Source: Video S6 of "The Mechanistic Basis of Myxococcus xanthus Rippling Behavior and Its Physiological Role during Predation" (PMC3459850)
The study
The authors combine agent-based computer simulations with time-lapse microscopy of the soil bacterium Myxococcus xanthus, a predator of other bacteria, to study how its cells move collectively on a surface, including travelling bands of high cell density called ripples.

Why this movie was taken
It is an experimental recording of areas with and without prey in one field of view. M. xanthus (in the paper's experiments, wild-type DK1622, for imaging mixed with about 0.5% GFP-expressing cells) is on half-strength CTT nutrient agar at 28–30 °C; the prey is E. coli AB2497. The image is greyscale, probably differential interference contrast (the caption does not say), with no fluorescence colour. The red vertical line marks approximately the edge of the region where prey was initially placed: "With prey" left, "Without prey" right. 21 frames, one every 2 min, about 40 min; the printed clock runs from 03:18:39 to 03:58:39 (its zero is not stated). Scale bar 50 µm.

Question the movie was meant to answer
How do the pattern and movement of the cell layer compare on the two sides of the line over time?

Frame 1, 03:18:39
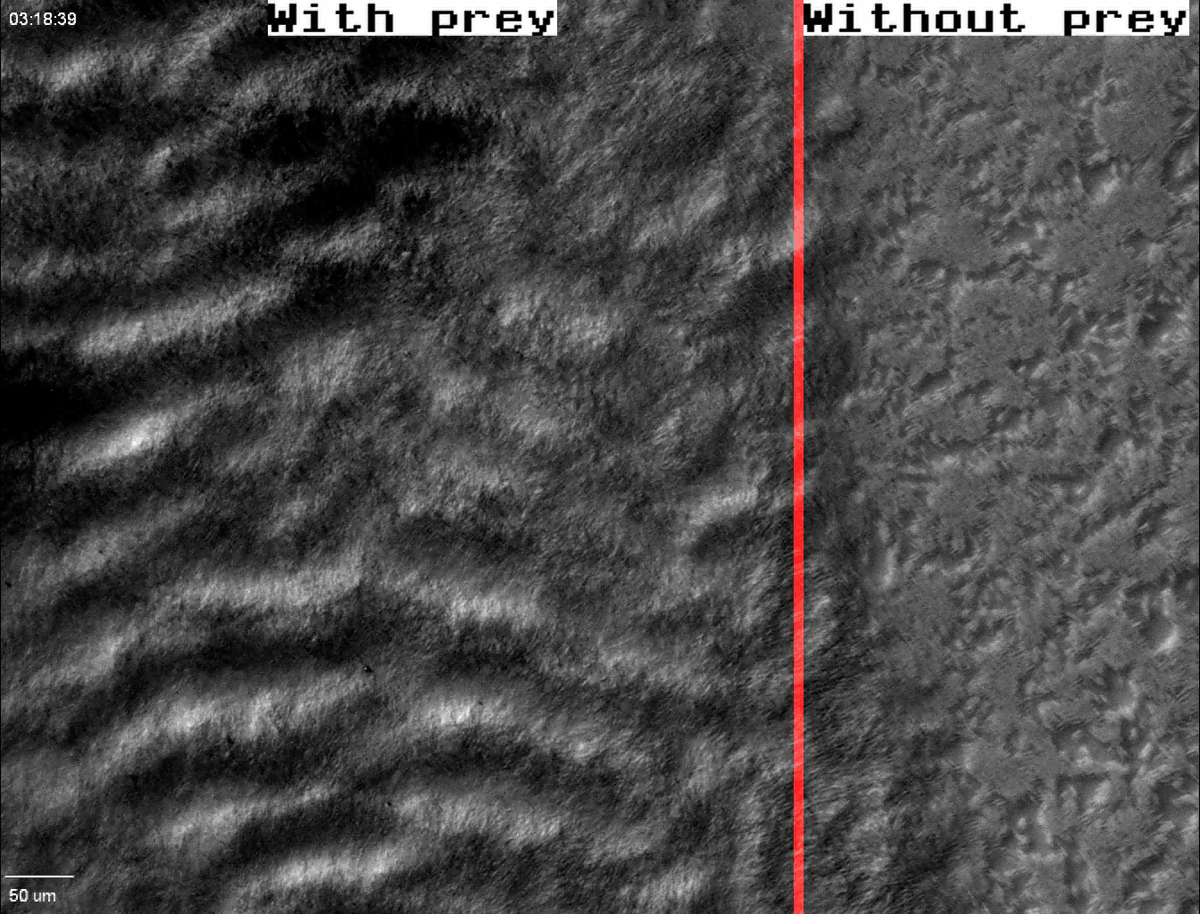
Myxococcus xanthus is a rod-shaped predatory bacterium that feeds by crawling over other bacteria in dense groups and lysing them with secreted and contact-delivered factors. From other work, each cell glides along its long axis using type IV pili and focal-adhesion motors, and every several minutes it swaps its leading and trailing poles under control of the Frz system. When contact between oppositely moving neighbours triggers reversals, a crowd of aligned cells can synchronise into travelling crests. Opposing crests then seem to pass through each other, while individual cells probably mostly shuttle back and forth. Lysed prey material, including peptidoglycan, is known to promote this rippling (PMC6971385). Here, one swarm spans ground with and without E. coli, so the recording tests whether the waves are confined to the prey area.

Rippling already appears established on the prey side: the dense layer is organised into elongated, roughly parallel crests, clearest in its lower left, mostly 75–90 µm apart and many cell lengths long. Toward the boundary the crests break into shorter, less ordered patches. Beyond it, the cells form an apparently thinner, patchy mat of small clusters and gaps, with no bands. The dense layer does not stop at the line: it reaches about 50 µm past it, and over 100 µm near the lower edge. A single frame cannot show that the crests travel, nor separate prey cues from cell density.

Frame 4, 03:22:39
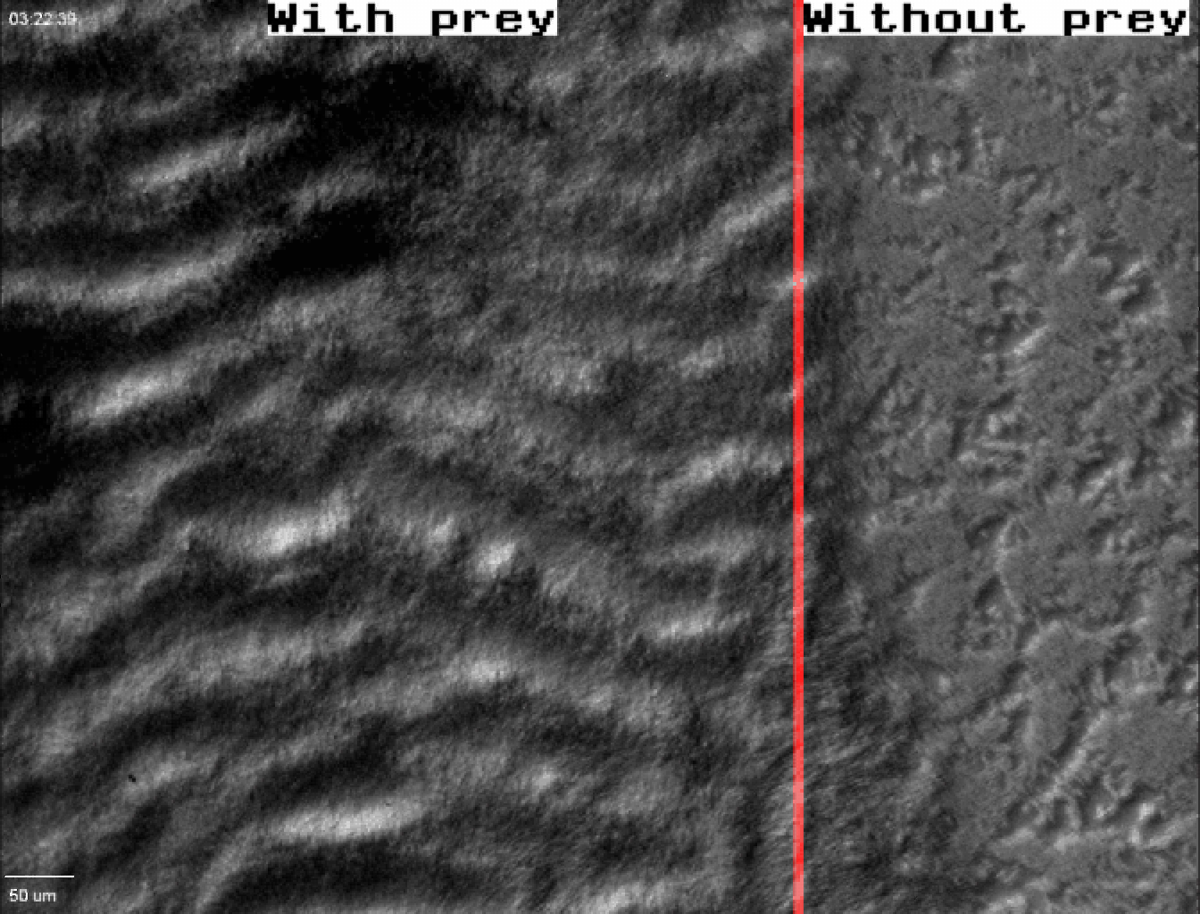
The prey-side swarm is rebuilding its crests within minutes, so the bands are moving crowds of cells rather than fixed ridges. In the lower left, one crest dissolves into a diffuse layer by 03:20:39 while two below it stand out strongly. By 03:22:39 crests have reappeared in that layer, at new positions but with broadly similar spacing. This fits opposing wave trains that overlap and separate again as cells glide and reverse. Individual cells and their reversals are not resolved, however, and with 2 min between frames I cannot reliably match crests or assign each a direction.

Toward the boundary, short, roughly parallel crests now stand on ground that was mottled, and some reach the line. Such waves alternately cancel and reinforce where they overlap, so this could be one phase of the cycle rather than a gain in order. Beyond the line, groups and gaps rearrange into irregular, branching patterns without forming parallel bands. Those cells are therefore active too; what they lack is ripple-like coordination, perhaps because they are sparser, lack prey-derived cues, or both.

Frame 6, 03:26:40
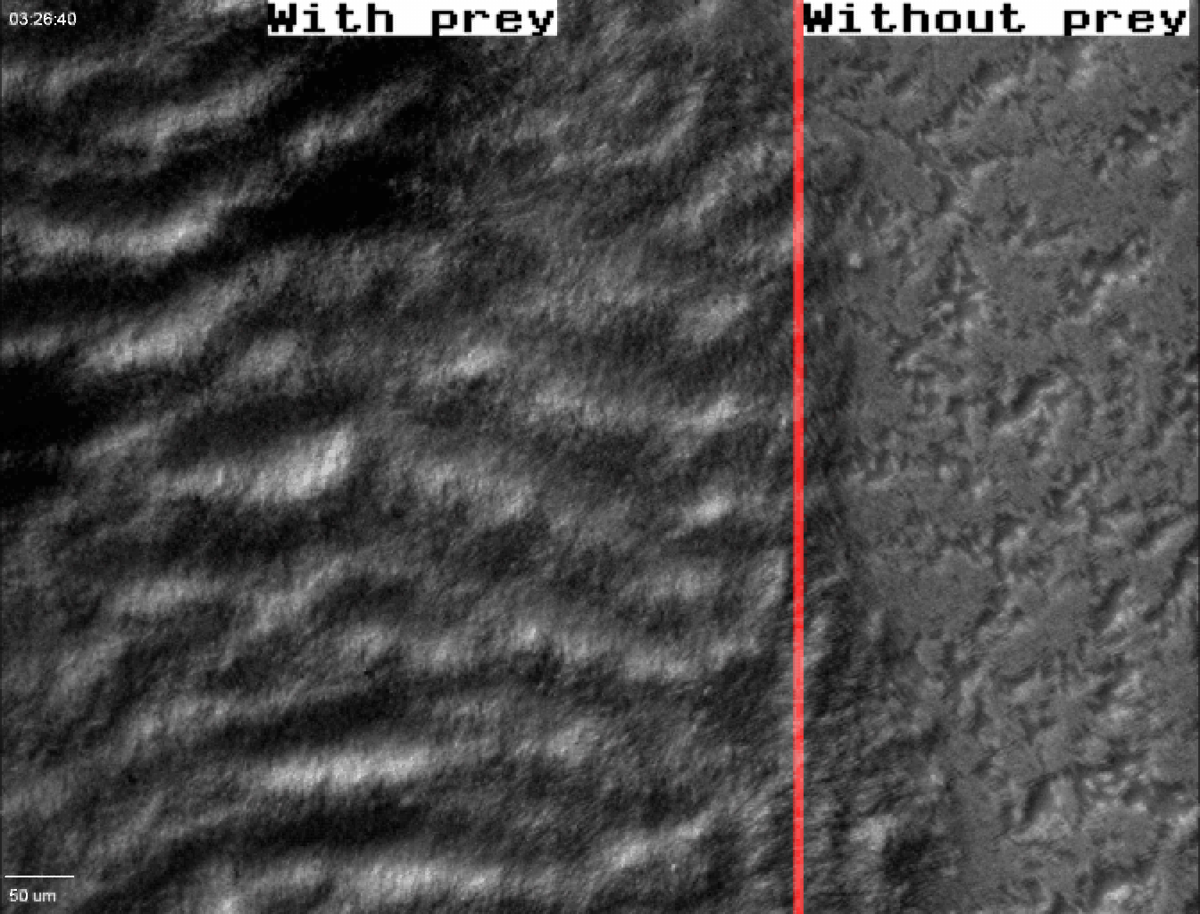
The prey-side crowd is alternating between two crest arrangements, as expected when opposing wave trains overlap and separate. In the lower left, two strong crests of 03:22:39 give way by 03:24:39 to bands near the former troughs, while a weaker crest between them holds its place and strengthens. By 03:26:40 a similar strong pair stands about 40 µm farther from the lower edge, and crests in the upper left are also displaced. That is about half the crest spacing, so a match in the opposite direction is almost as close, and the crests could equally be newly formed overlaps. No crest speed follows from this step alone.

Short crests near the boundary fade into a mottled layer and then return, so order there waxes and wanes with the waves.

Beyond the line, cell groups and gaps change shape within 2 min without forming a repeating band pattern. The dense spillover has not advanced, so lower density beyond it remains as plausible as missing prey cues.

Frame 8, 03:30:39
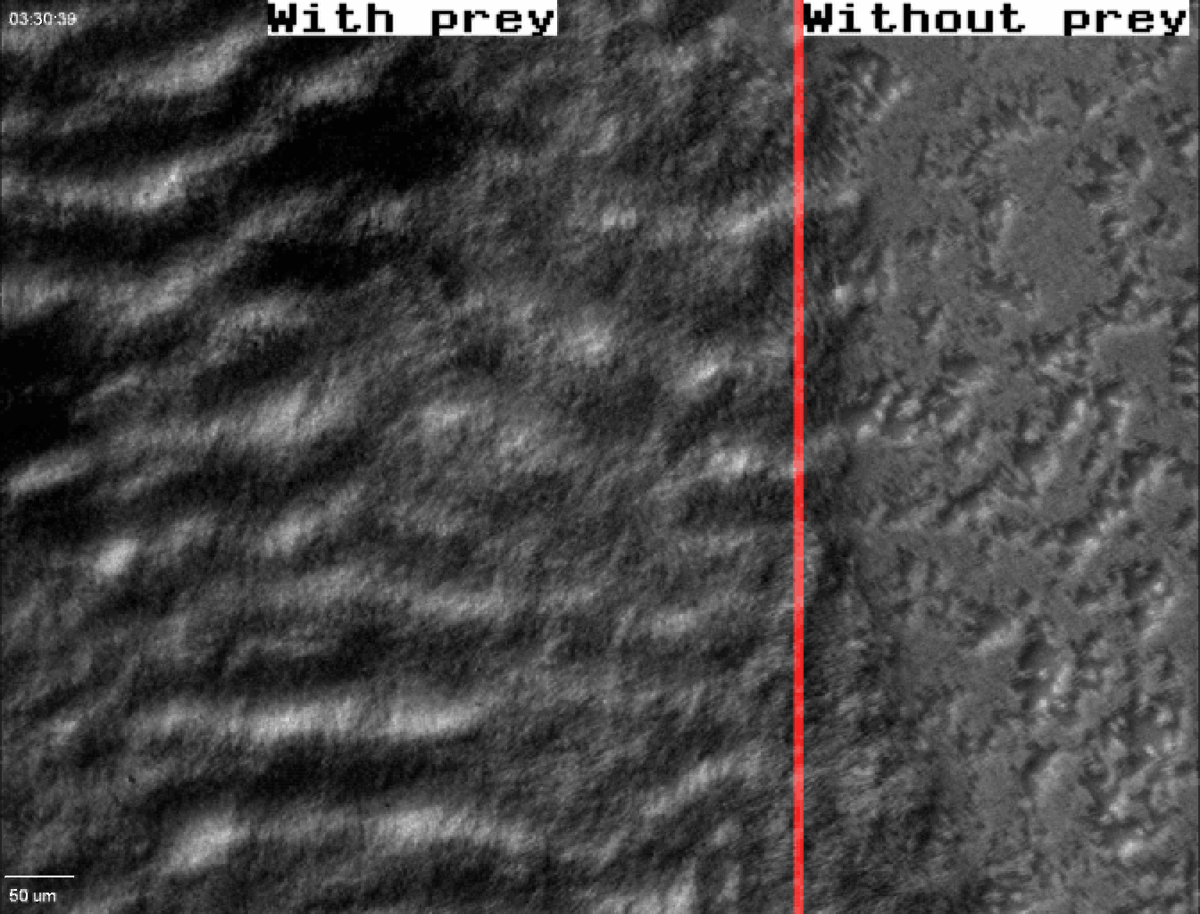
The prey-side cells keep relocating their crests across the whole layer without losing the overall spacing, so the wave pattern persists although each crest is short-lived. In the lower left, the two strong crests pass through slanted, broken bands at 03:28:39, then stand as straighter bands about 35–40 µm from their old positions. That is roughly half the crest spacing, so either travel direction fits, as does alternation by opposing trains. The cycle can now be timed: at 03:28:39 several lower-left crests stand within about 10 µm of where crests stood at 03:18:39. With crests about 80 µm apart and a repeat of about 10 min, each train would travel at about 8 µm/min.

The dense spillover just past the line forms a crest-like band at 03:28:39, nearly parallel to the line, which has faded by 03:30:39. Crowded cells there can still coordinate, although prey or its lysate could extend past this approximate border. Farther out, cells reshape their ragged groups and gaps, moving without building a repeating pattern.

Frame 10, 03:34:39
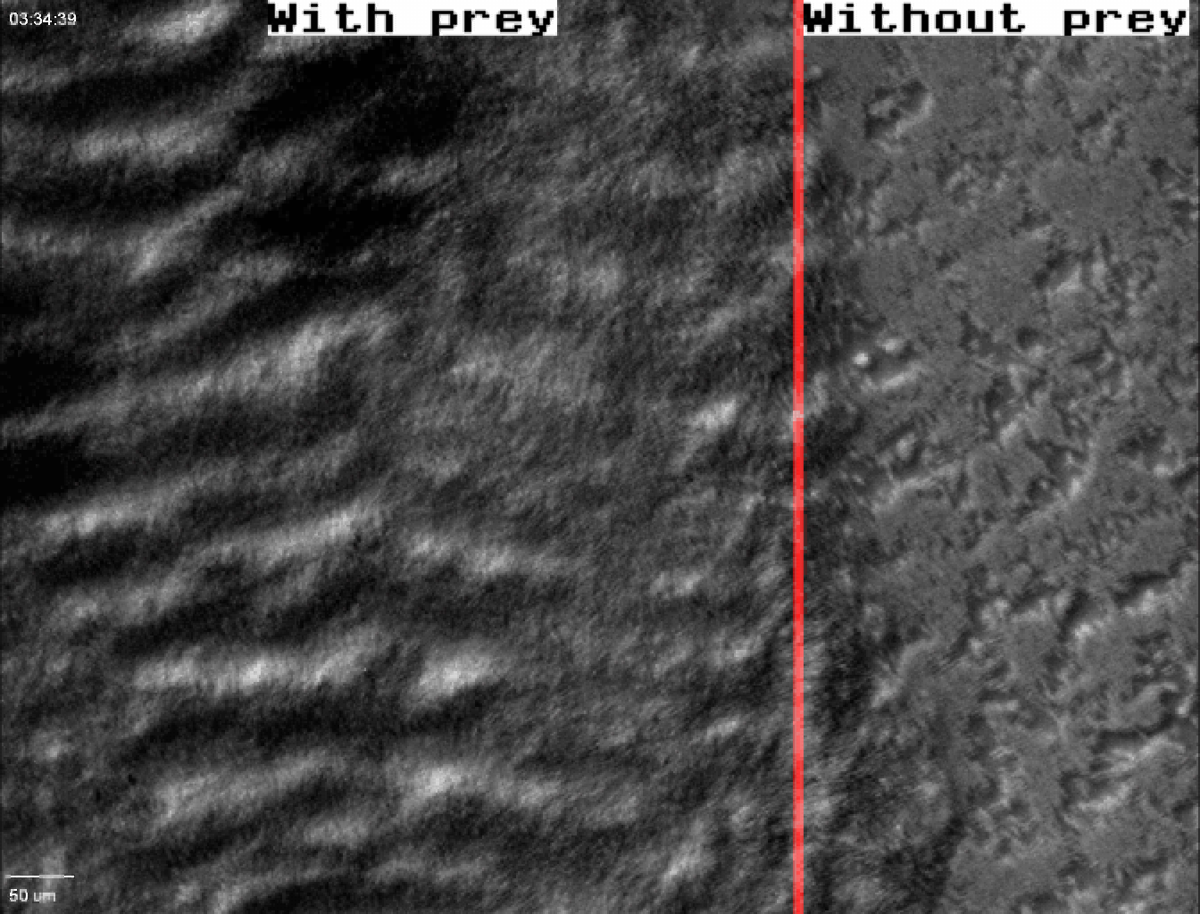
The rippling crowd has cycled again, and in the lower left the cells now stand in a more complete set of crests. The upper of the two strong crests of 03:30:39 breaks into slanted, uneven segments by 03:32:39. The lower one stays near its place and gathers into an intense band at the end nearer the central crests. By 03:34:39 a similar pair stands about 30–40 µm farther from the lower edge. That is again about half a spacing, so travel direction stays ambiguous. Just above, short, intense patches at 03:32:39 give way to longer, narrower bands by 03:34:39, as would happen if overlapping crests slid apart, though fresh crowding could look the same.

Left and central crests meet at an angle, probably because neighbouring groups of cells differ in alignment. Fine streaks run across the lower-left crests, consistent with cells lying roughly along the direction of wave travel.

Near the boundary, arched crests appear briefly and fade. Beyond it, cells remodel their many small gaps into broader mats with branching edges, still without parallel bands, and the dense spillover has not advanced.

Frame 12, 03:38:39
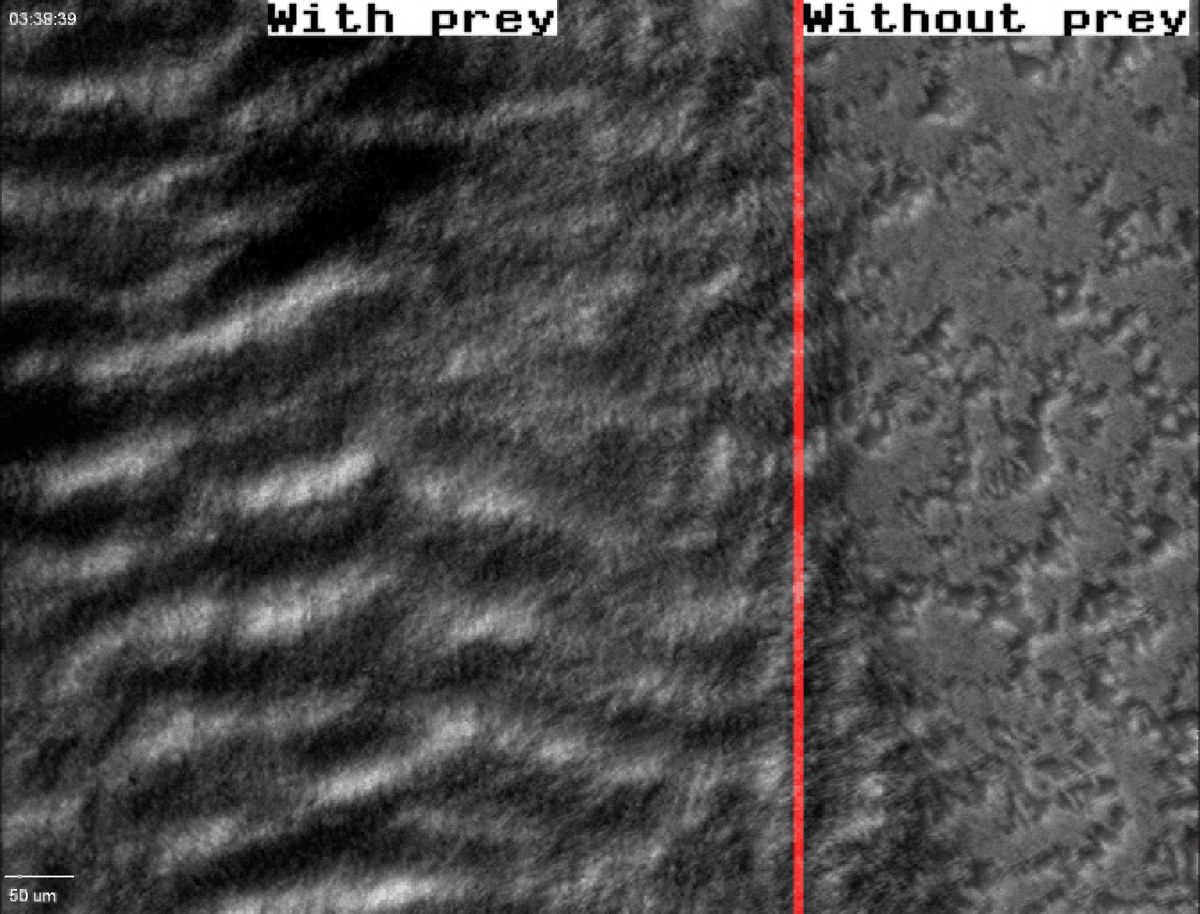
The prey-side cells complete another exchange of crests, but not all in step. In the lower left, an upper crest has already re-formed about 40 µm away by 03:36:39 and then stays in place; the next breaks into slanted segments before rejoining. The lowest first strengthens where it stands, then gives way to slanted crests on either side. By 03:38:39 most crests again sit about half a spacing (near 40 µm) from their 03:34:39 positions. The lower-left pattern of 03:38:39 also lies close to that of 03:28:39, a second repeat after 10 min. With crests about 80 µm apart, this again gives about 8 µm/min for the underlying trains.

Left and central crests still meet at an angle, now forming a chevron near the lower centre, which is consistent with lasting differences in cell alignment between neighbouring groups.

In the dense spillover, cells gather into compact patches again, some 8–10 min after the band of 03:28:39, so crowded cells just past the line may share the rhythm. Its edge stays near its earlier limit. Farther out, cells reshape a mat with finer, scattered gaps but build no repeating bands.

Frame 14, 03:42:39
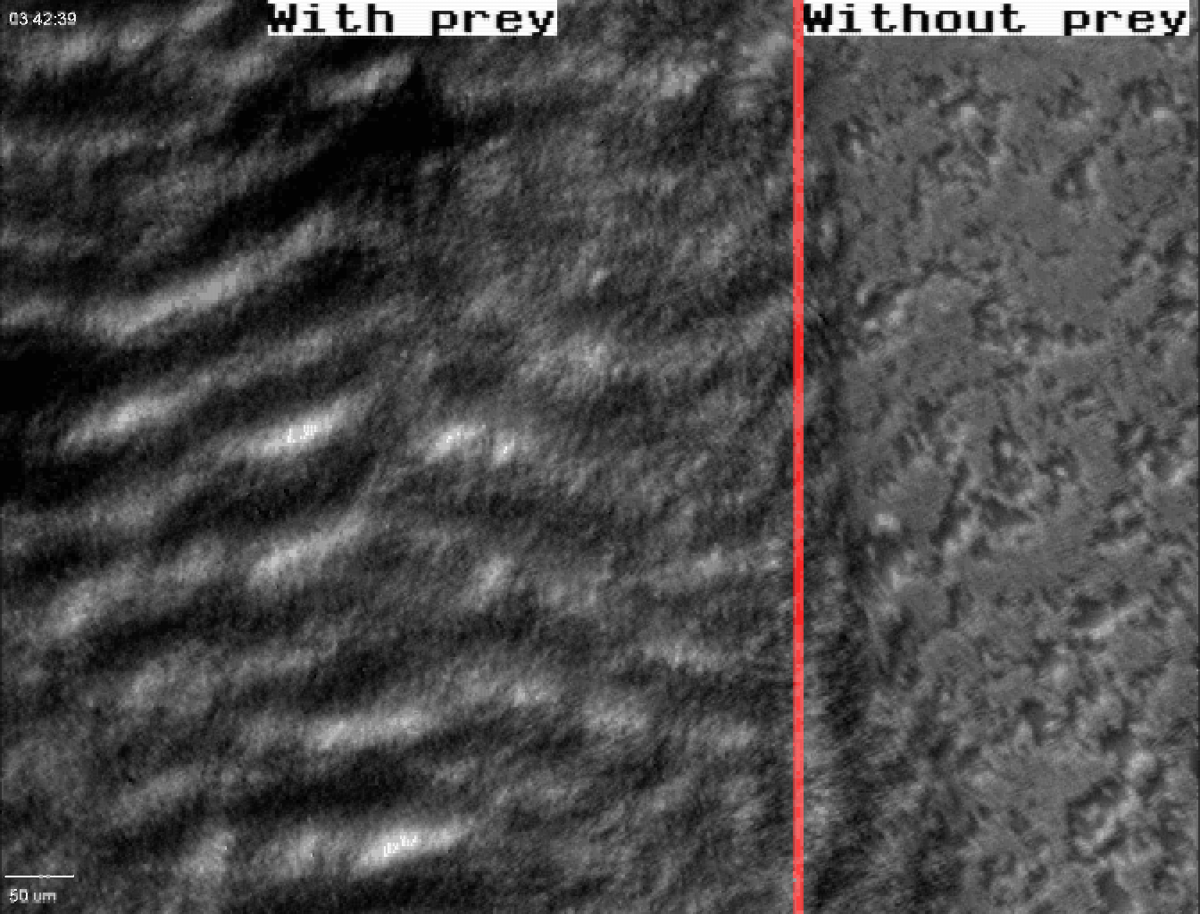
The rippling cells hand crests over again, but neighbouring crests are out of phase. In the lower left, one strong crest has given way by 03:40:39 to weaker bands on either side, while the two below it hold position and straighten. By 03:42:39 intense crests stand near those weaker bands, and most lower-left crests sit about 40 µm farther from the lower edge. Simple splitting of one crest would need about 17–20 µm/min, faster than gliding usually reported for this species. Opposing trains of about 8 µm/min do not need this: where they cancel the crest fades, and where they reinforce, half a spacing away, another grows.

The chevron smooths into straighter bands and then a shallow arch, so it was partly a matter of wave phase; an angled mismatch persists higher up.

Near the line, short crests sharpen at 03:40:39 and fade again. Beyond it, cells close some gaps and open others without forming bands, and the spillover has not advanced.

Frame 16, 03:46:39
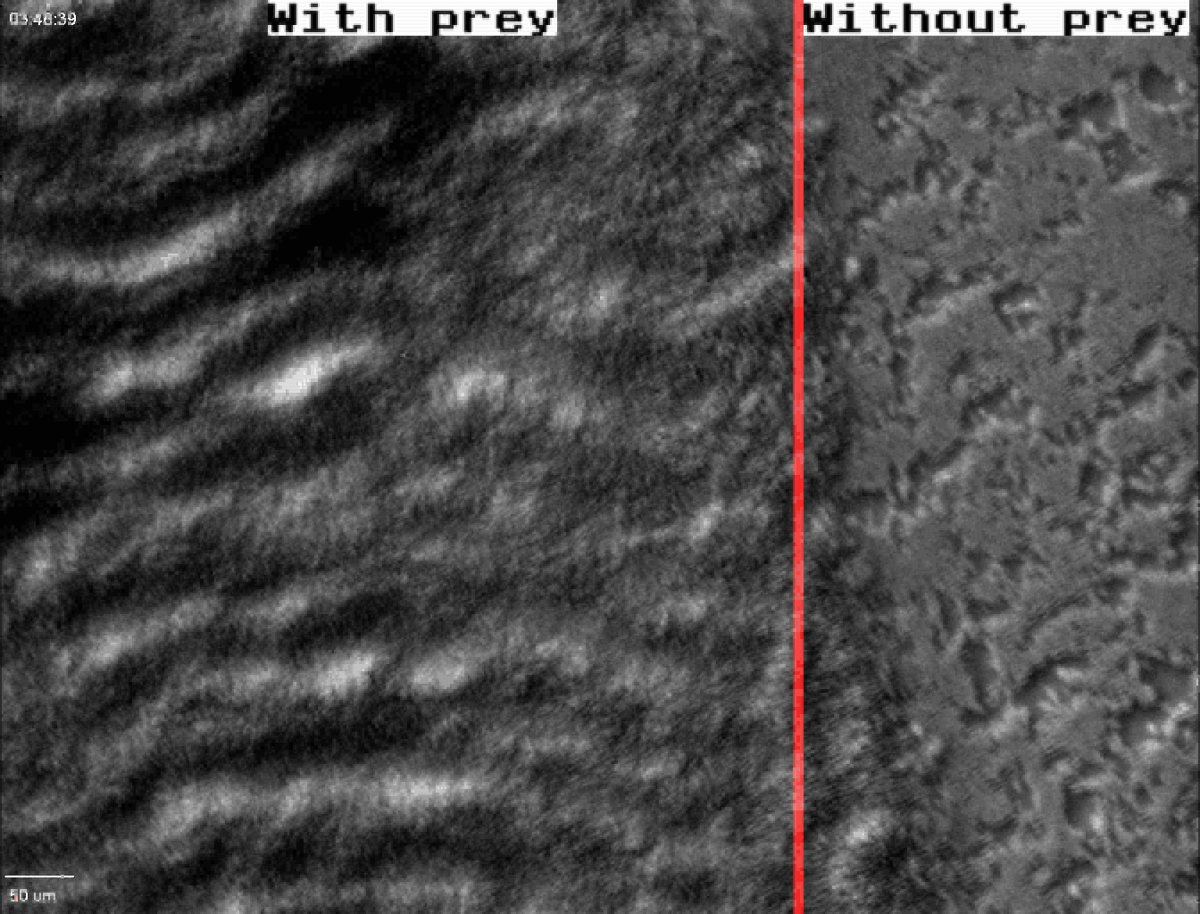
The prey-side crowd is building and dissolving crests at alternating positions, more like overlapping opposing waves than one train gliding steadily. In the lower left, one strong crest is replaced by 03:44:39 by a weak patch about 40 µm farther from the lower edge, which then brightens almost in place. The crest below it meanwhile holds position and sharpens, then disperses by 03:46:39. The lowest crest fades by 03:46:39 as weak bands about 40 µm away join into one long crest. A single steady train would instead slide each crest smoothly. Reversals on contact would explain this stop-and-start behaviour, but remain unseen.

Near the line, a slanted crest forms at the boundary, and a compact, curved one appears within the lower spillover. Coming about 10 min after the patches of 03:36:39 and nearly 20 min after the band of 03:28:39, it suggests that cells in the spillover crowd together in a similar rhythm to the prey side. Farther out, cells consolidate into smoother mats around fewer, larger gaps with branching edges. That suggests cohesion and active movement, still without periodic bands.

